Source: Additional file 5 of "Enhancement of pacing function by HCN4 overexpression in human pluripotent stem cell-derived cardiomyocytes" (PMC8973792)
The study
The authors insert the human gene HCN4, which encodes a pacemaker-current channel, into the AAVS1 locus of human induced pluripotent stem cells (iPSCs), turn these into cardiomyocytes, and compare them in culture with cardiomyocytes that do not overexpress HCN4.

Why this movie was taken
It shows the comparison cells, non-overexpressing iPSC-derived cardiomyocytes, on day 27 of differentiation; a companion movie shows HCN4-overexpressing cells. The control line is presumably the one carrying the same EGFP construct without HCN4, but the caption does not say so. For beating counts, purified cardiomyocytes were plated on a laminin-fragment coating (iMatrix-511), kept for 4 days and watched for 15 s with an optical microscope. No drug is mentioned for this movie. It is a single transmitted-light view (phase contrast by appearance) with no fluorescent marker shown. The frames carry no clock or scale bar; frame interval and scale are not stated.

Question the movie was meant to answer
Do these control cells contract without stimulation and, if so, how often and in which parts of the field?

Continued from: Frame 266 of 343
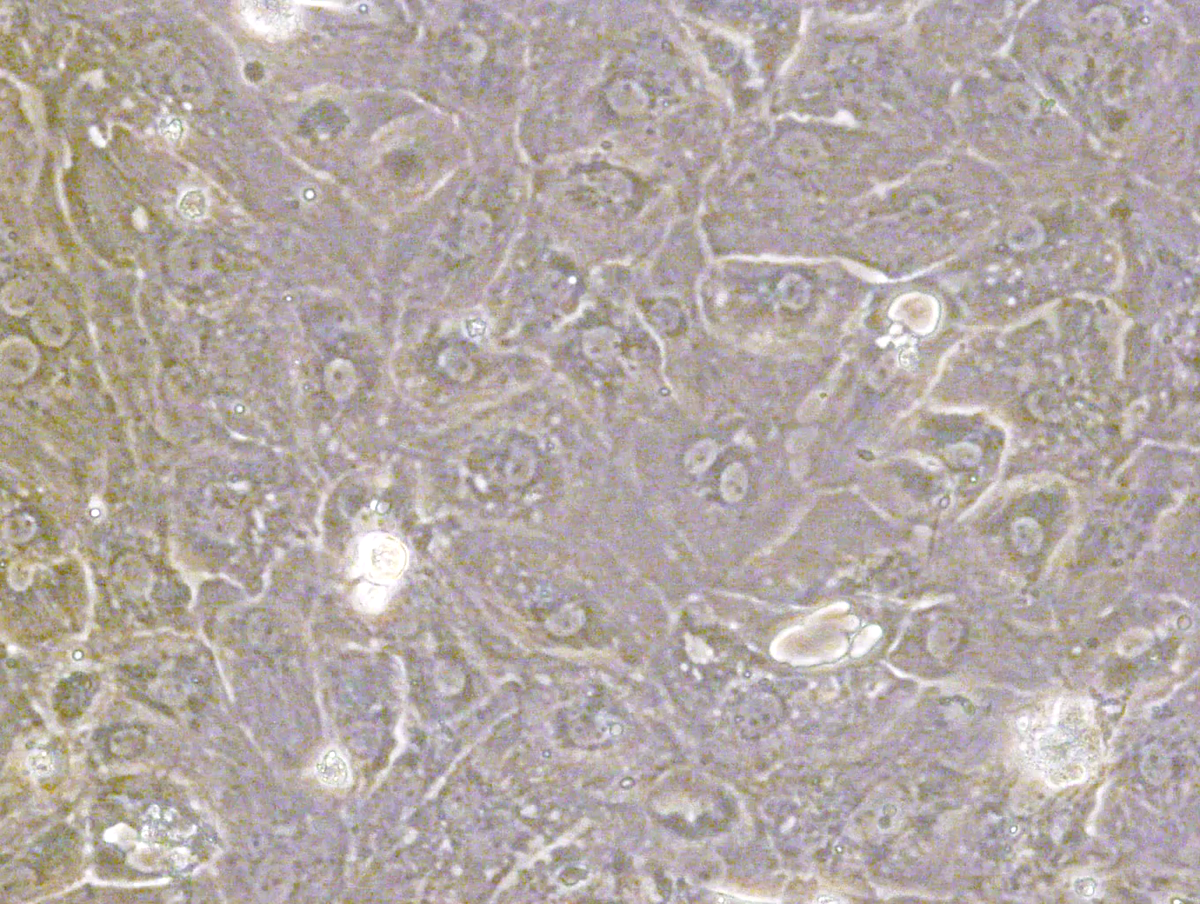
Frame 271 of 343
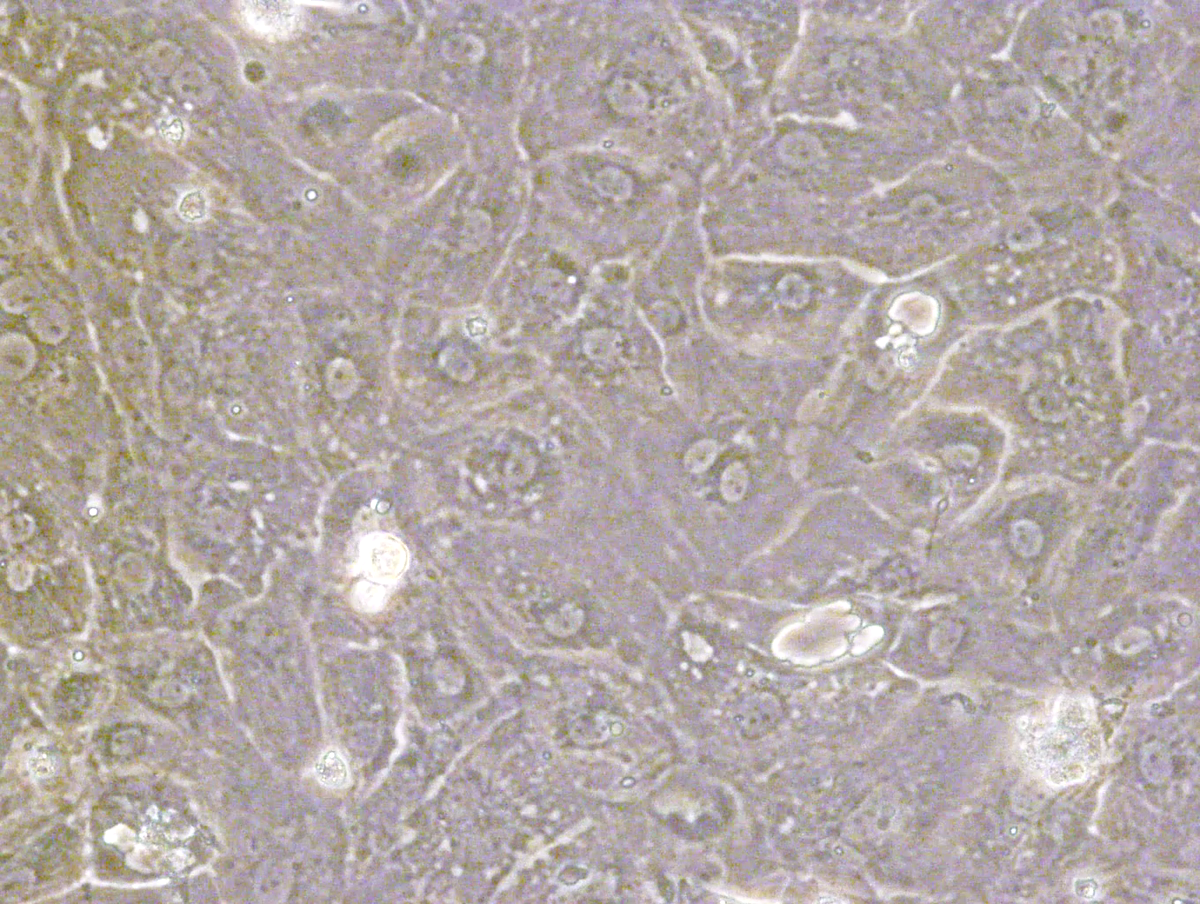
The cardiomyocytes relax across most of the sheet, the main recoil of the third contraction. In a single refreshed view, relief fades from the star-shaped cell above the central paired nuclei, the cells near the top centre and the band along the bottom of the sheet. At the left edge cytoplasm lightens and two nuclei stand out. Two cells toward the right, below the rounded refractile body, lose phase-bright rims and perinuclear darkness, as expected if they thin while cross-bridges detach. The large clump near the lower right returns most of the way to its resting place. Calcium removal is probably nearing completion in most cells, and stretched adhesions and cytoskeleton spring back.

If the movie spans 15 s, this recoil comes about 1.4–1.7 s after onset, in line with the earlier beats given the uncertain start. Its speed is not measurable, since all of it falls between two views about 0.3 s apart. Sharing one late recoil suggests that the cells unload together, electrically or mechanically, even though they shortened in sequence.

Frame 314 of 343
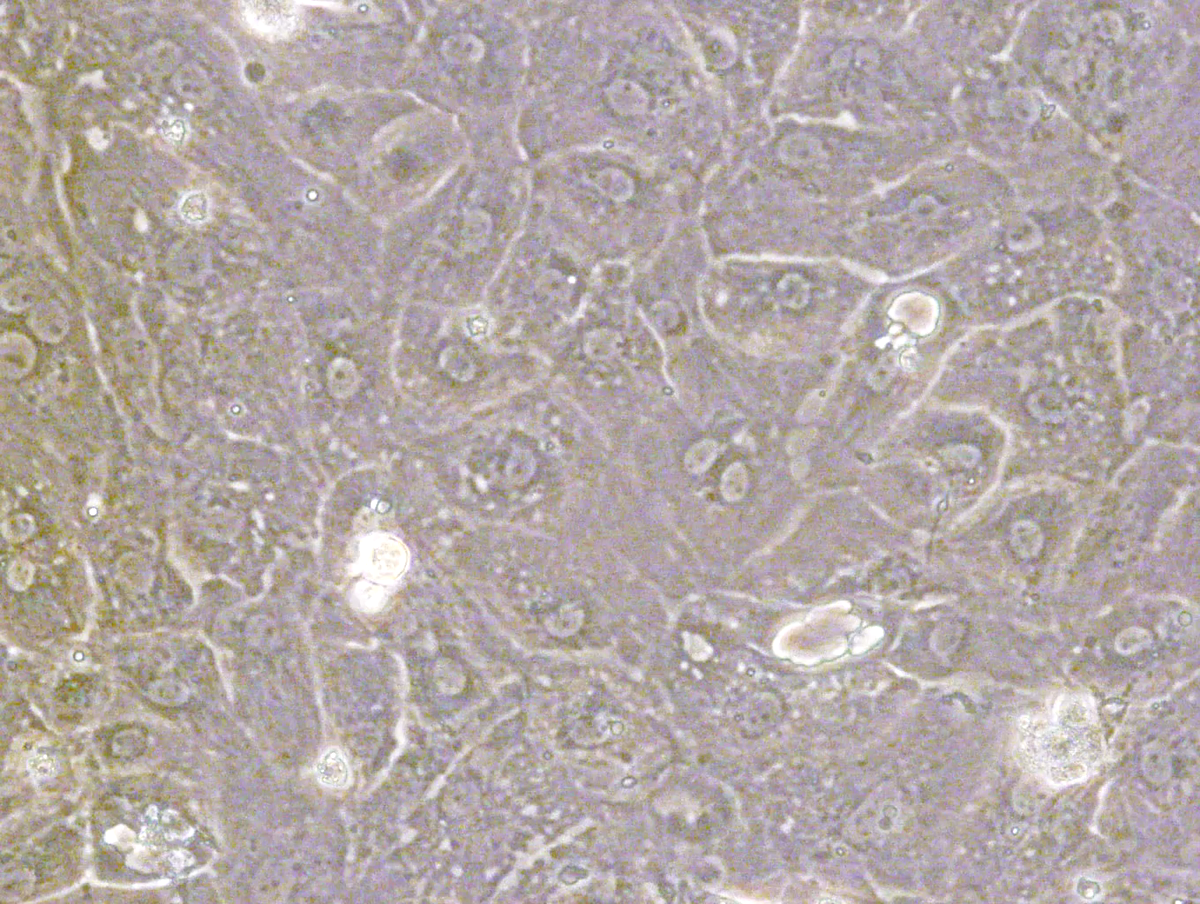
The cardiomyocytes complete their relaxation by about frame 277 and rest in diastole, and no contraction interrupts it. Borders, the large clumps and the paired nuclei hold their places, and the cells toward the right that gathered dark relief in earlier beats stay smooth around clear nuclei. A few nuclei look crisper by frame 314, but without coordinated movement this is probably a refreshed compressed image and not a late mechanical change.

If the movie spans 15 s, this is about 1.6 s of full rest. Cytosolic calcium is probably low while native pacemaker currents slowly depolarize some cells toward threshold, though neither is measured. No extra beat or aftercontraction appears, which fits a slow, orderly rhythm.

The ring of dark granules around the nucleus left of the central pair persists through this rest, so it is probably resting organelles rather than residual tension. A fourth beat is still expected near frame 331–335.

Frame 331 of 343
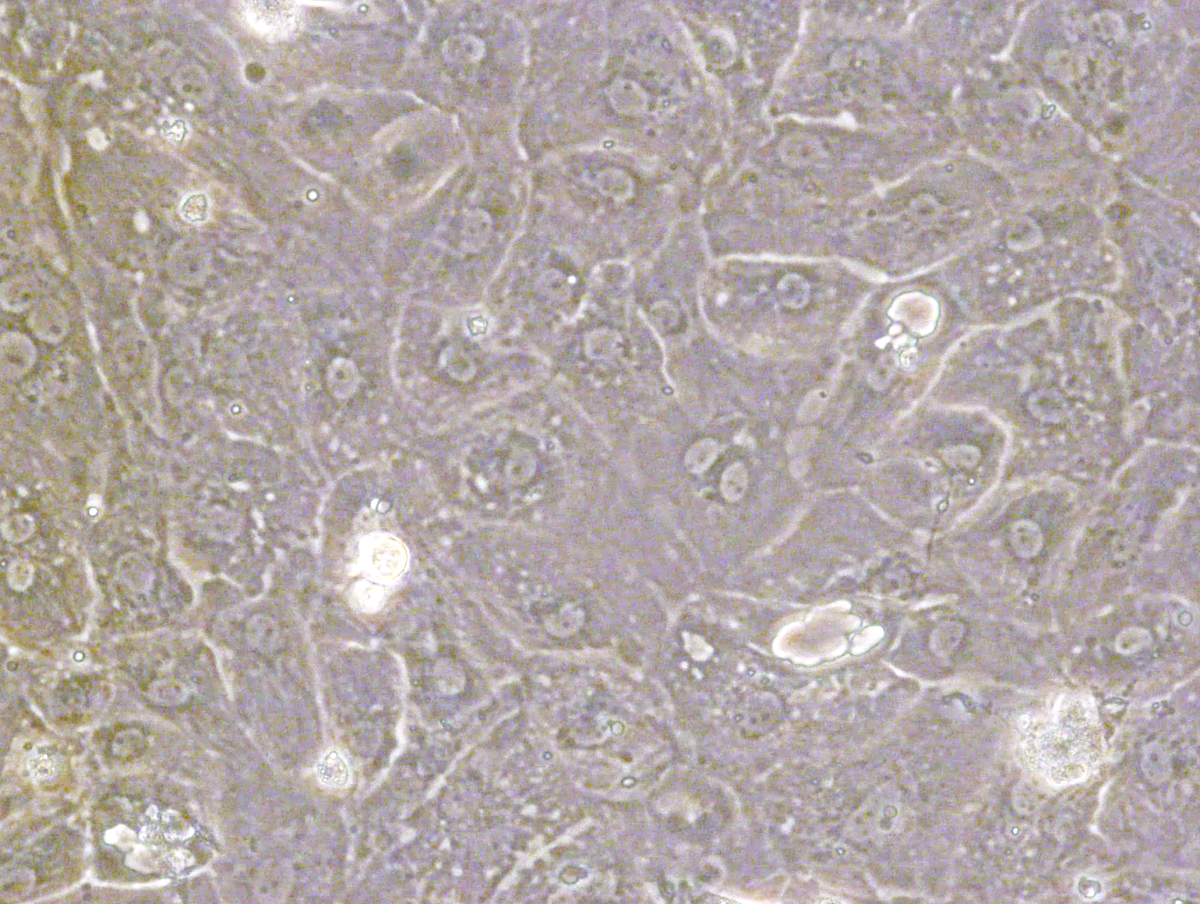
The cardiomyocytes remain in diastole as far as the movie shows, and the fourth beat has not visibly begun as its predicted window opens. The last fresh view is frame 328, so the next onset could be up to a few frames nearer than it looks. The cells that shorten early in each beat are still relaxed: the one toward the right keeps a clear nucleus without radiating dark relief, and the spindle-shaped cell above the rounded refractile body stays smooth. The borders and clumps around them show no coordinated pull, and differences in how crisp nuclei look are no larger than at other times of rest.

The third beat began between frames 232 and 239, so at least 89 frames have passed, about 4 s if the movie spans 15 s. This is still within the earlier spacing, so the rhythm has not failed or clearly slowed. Native pacemaking is probably still bringing some cells toward threshold, but mechanical rest cannot show how close they are. The last 12 frames will test the prediction.

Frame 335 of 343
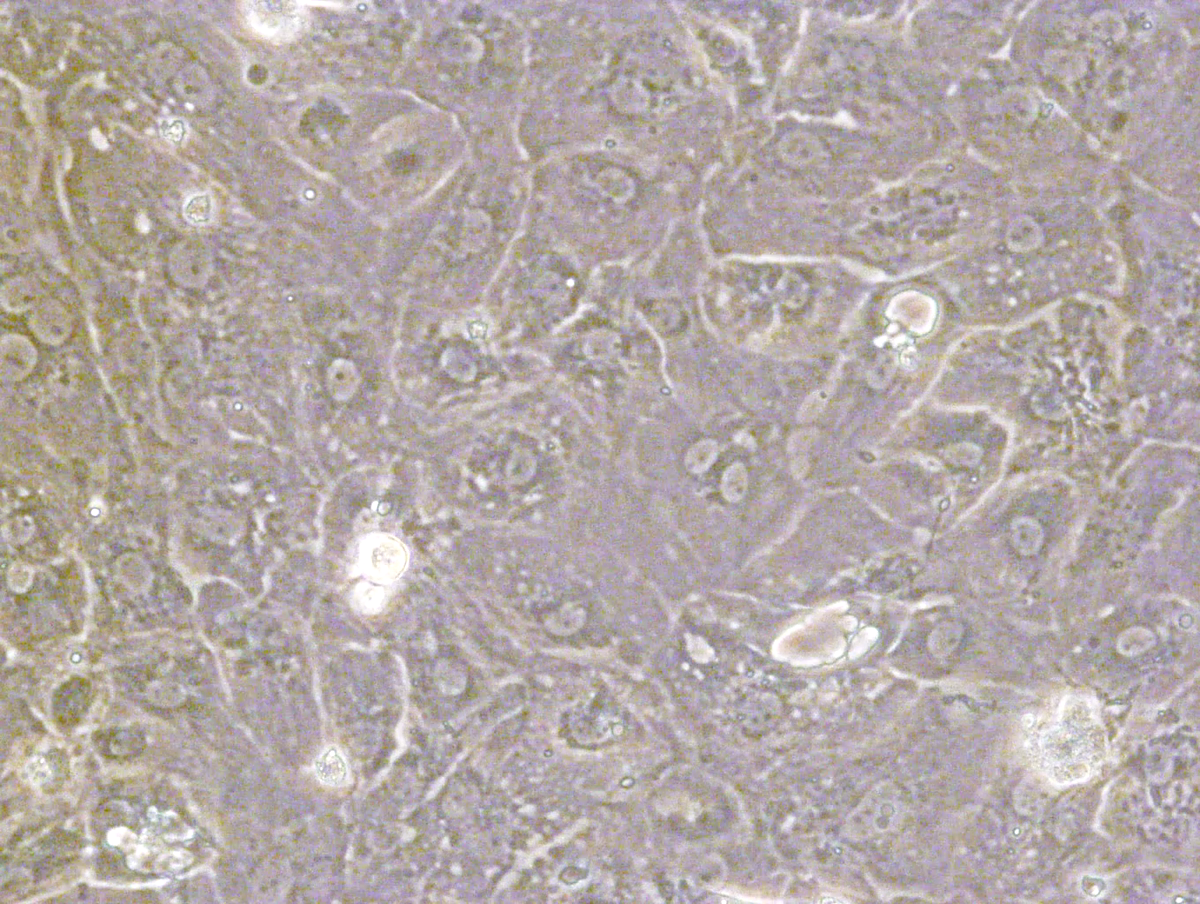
The cardiomyocytes contract a fourth time, within the predicted window and again with no stimulation mentioned. The cell toward the right gathers radiating dark relief beside its nucleus, the spindle-shaped cell above the rounded refractile body turns granular, and the lower right corner cell coarsens and draws the large clump beside it. Small particles shift unequally, as local pulling predicts, while the paired-nuclei cell barely deforms.

The three intervals average about 96 frames, so if the movie spans 15 s, the rate is about 14 per minute. Each interval agrees with the others to within one refreshed view, about 0.3 s. Such regularity fits slow native pacemaking that recruits most of the field through gap junctions, though neither voltage nor coupling is measured.

The cells near the top centre, at the left edge and around the lower-left clump have begun to darken but are still well short of the contraction they reached in earlier beats. The view closely matches the first one of the second beat, so the early-then-late order is being repeated at the same stage.

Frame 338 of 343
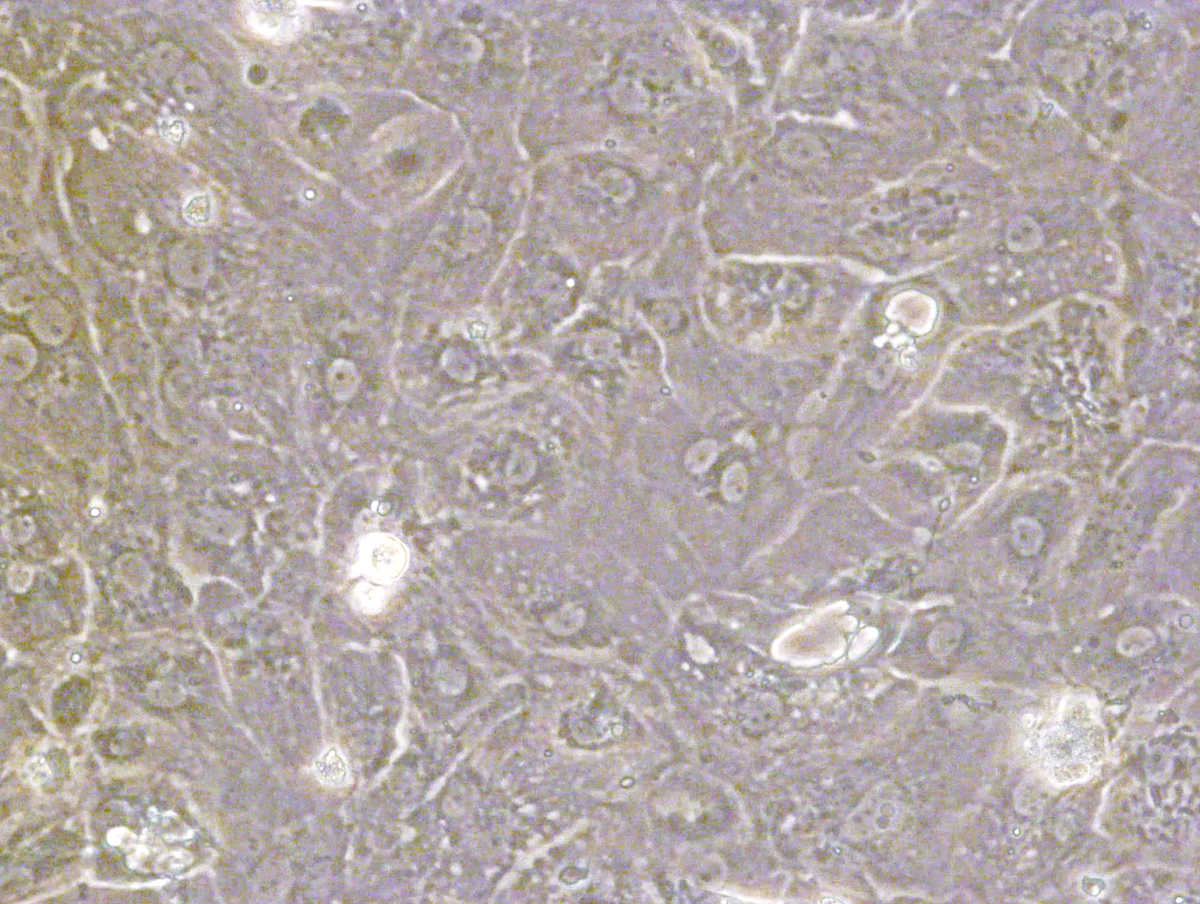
The cardiomyocytes are seen only at the same instant of the fourth contraction, because the picture has not refreshed since frame 335. Dark relief beside the nucleus of the cell toward the right and in the cell left of the rounded refractile body therefore cannot show whether shortening has paused. Cytosolic calcium is probably still high enough for cross-bridges to carry tension in the early cells while the late ones are still building it.

Only five frames remain, about 0.2 s if the movie spans 15 s. Earlier beats took over a second to relax fully, so this one will probably be cut off, leaving its duration unmeasured. The beat count is unaffected: four onsets in 15 s would extrapolate to 16 per minute, whereas the intervals give about 14. The difference comes from counting whole beats in a short window, not from a change in pacemaking.

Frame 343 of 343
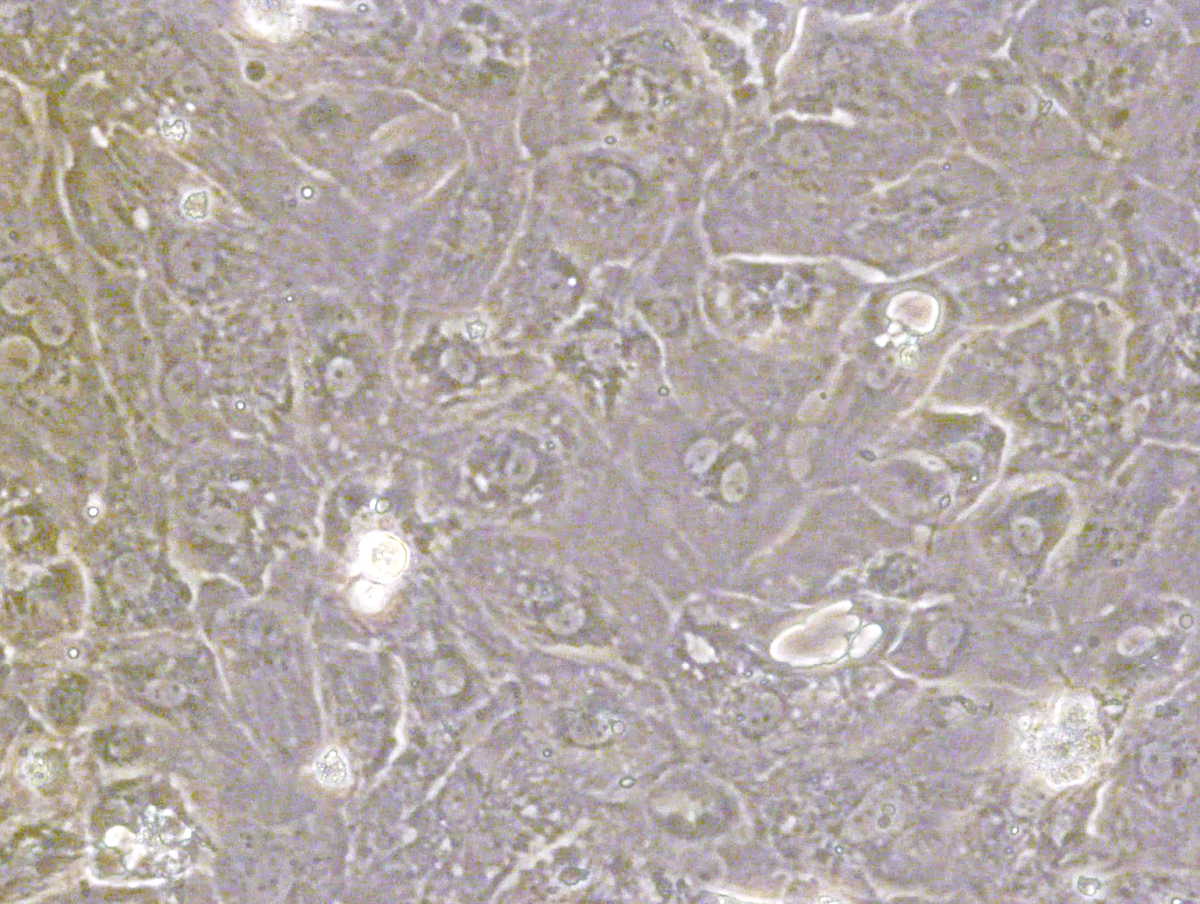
The fourth beat enters the same mixed phase as the earlier ones: early cardiomyocytes relax while later ones are still shortening. Between frames 340 and 341 the cell toward the right loses its radiating relief, and nuclei reappear in the spindle-shaped cell above the rounded refractile body and in the lower right corner cell. Over the same step, relief coarsens in the star-shaped cell above the central paired nuclei, in cells near the top centre, and most strongly at the left edge and around the lower-left clump. A cell toward the right gains a phase-bright rim and darker perinuclear cytoplasm, probably as it thickens.

The early-then-late order now appears in four beats, with the lag known only to roughly 0.2–0.3 s. Its recurrence points to stable differences in calcium handling, twitch kinetics or coupling, none measured here.

The movie ends before recoil finishes. These control cells beat unstimulated across most of the field, at about 14 per minute if it spans 15 s, with staggered cell timing. The native machinery is sufficient for this slow, regular rhythm, though its currents remain unidentified.

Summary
Human iPSC-derived cardiomyocytes, attached to laminin and to one another as a sheet, beat four times without reported stimulation. Contractions begin between frames 40–46, 136–142, 232–239 and 328–335, separated by long diastolic rests. If 343 frames span 15 s, intervals are about 4.2 s. In each beat, perinuclear cytoplasm coarsens as cells probably thicken during sarcomere shortening. Some cells peak and begin to relax while others are still shortening, as at frames 53, 149 and 343; frame 239 catches the third beat on its way up, with the early cells well ahead. Most of the sheet then stays contracted until a largely shared recoil near frames 72, 168–174 and 271, so the first three beats last roughly 1.2–1.7 s; the fourth is cut off. Resting frames 97, 193 and 314 show most nuclei clear again.

In other work, native pacemaker currents and calcium cycling bring such cells to threshold; disabling native HCN4 strongly slows the beating of stem-cell-derived cardiomyocytes [PMC11263024]. Gap junctions pass the impulse on, and calcium drives shortening until SERCA and sodium-calcium exchange remove it. The repeated, widespread beats fit that scheme, but voltage, calcium and coupling were not measured. The picture refreshes only about every 6–7 frames, roughly 0.3 s, which limits timing within each beat.

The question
Yes: these control cells contract spontaneously. Four regular onsets, about 96 frames apart, give about 14 beats per minute; simply counting four beats in 15 s would give 16. About nine-tenths of the field moves beyond resting noise in every beat, most strongly at the lower left, the left edge, the top centre and the lower right corner, while the central cell with paired nuclei barely deforms. The movie clearly answers whether they beat and broadly where. It answers rate only partly, because the 15 s duration is assumed, and it resolves no starting site. It cannot by itself show what HCN4 changes; in the companion movie of HCN4-overexpressing cells, contractions recur about every 35 frames, some 2.7 times as often if both files play at the same speed, but that is one field of each.

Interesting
1. Cardiomyocytes contract in a repeatable early-then-late order. The lower right corner, the spindle-shaped cell and the cell toward the right lead; the top centre, left edge and lower left follow (frames 149, 239, 343). Differences in calcium handling, twitch kinetics or coupling could cause this, or late cells could stretch the early ones back. In other iPSC-cardiomyocyte sheets, contraction likewise did not simply follow the order of excitation [PMC7511828]. I am fairly confident of the order, but not of the lag or cause. Fast uncompressed imaging with calcium and voltage dyes, plus connexin-43 staining, would test it.

2. The central cell with paired nuclei barely deforms in any beat, its change staying at resting noise while its neighbours contract. It may have few myofibrils, be held under balanced tension, or be a non-cardiomyocyte. I am confident of the stillness, not the identity. Troponin and α-actinin staining with traction-force microscopy after filming would distinguish these.

3. A few small refractile bodies at the upper left, and most clearly one at the lower left, creep steadily in one direction without returning, two to four times as far as the slow drift shared by the whole field. They creep during rest as well as across beats, so beating alone does not drive them. Loose cells or debris may be carried by medium or partly ratcheted by beating, making them imperfect markers of pull. I am confident of the shift, not of its cause. Tracking them with beating blocked by blebbistatin would test this.

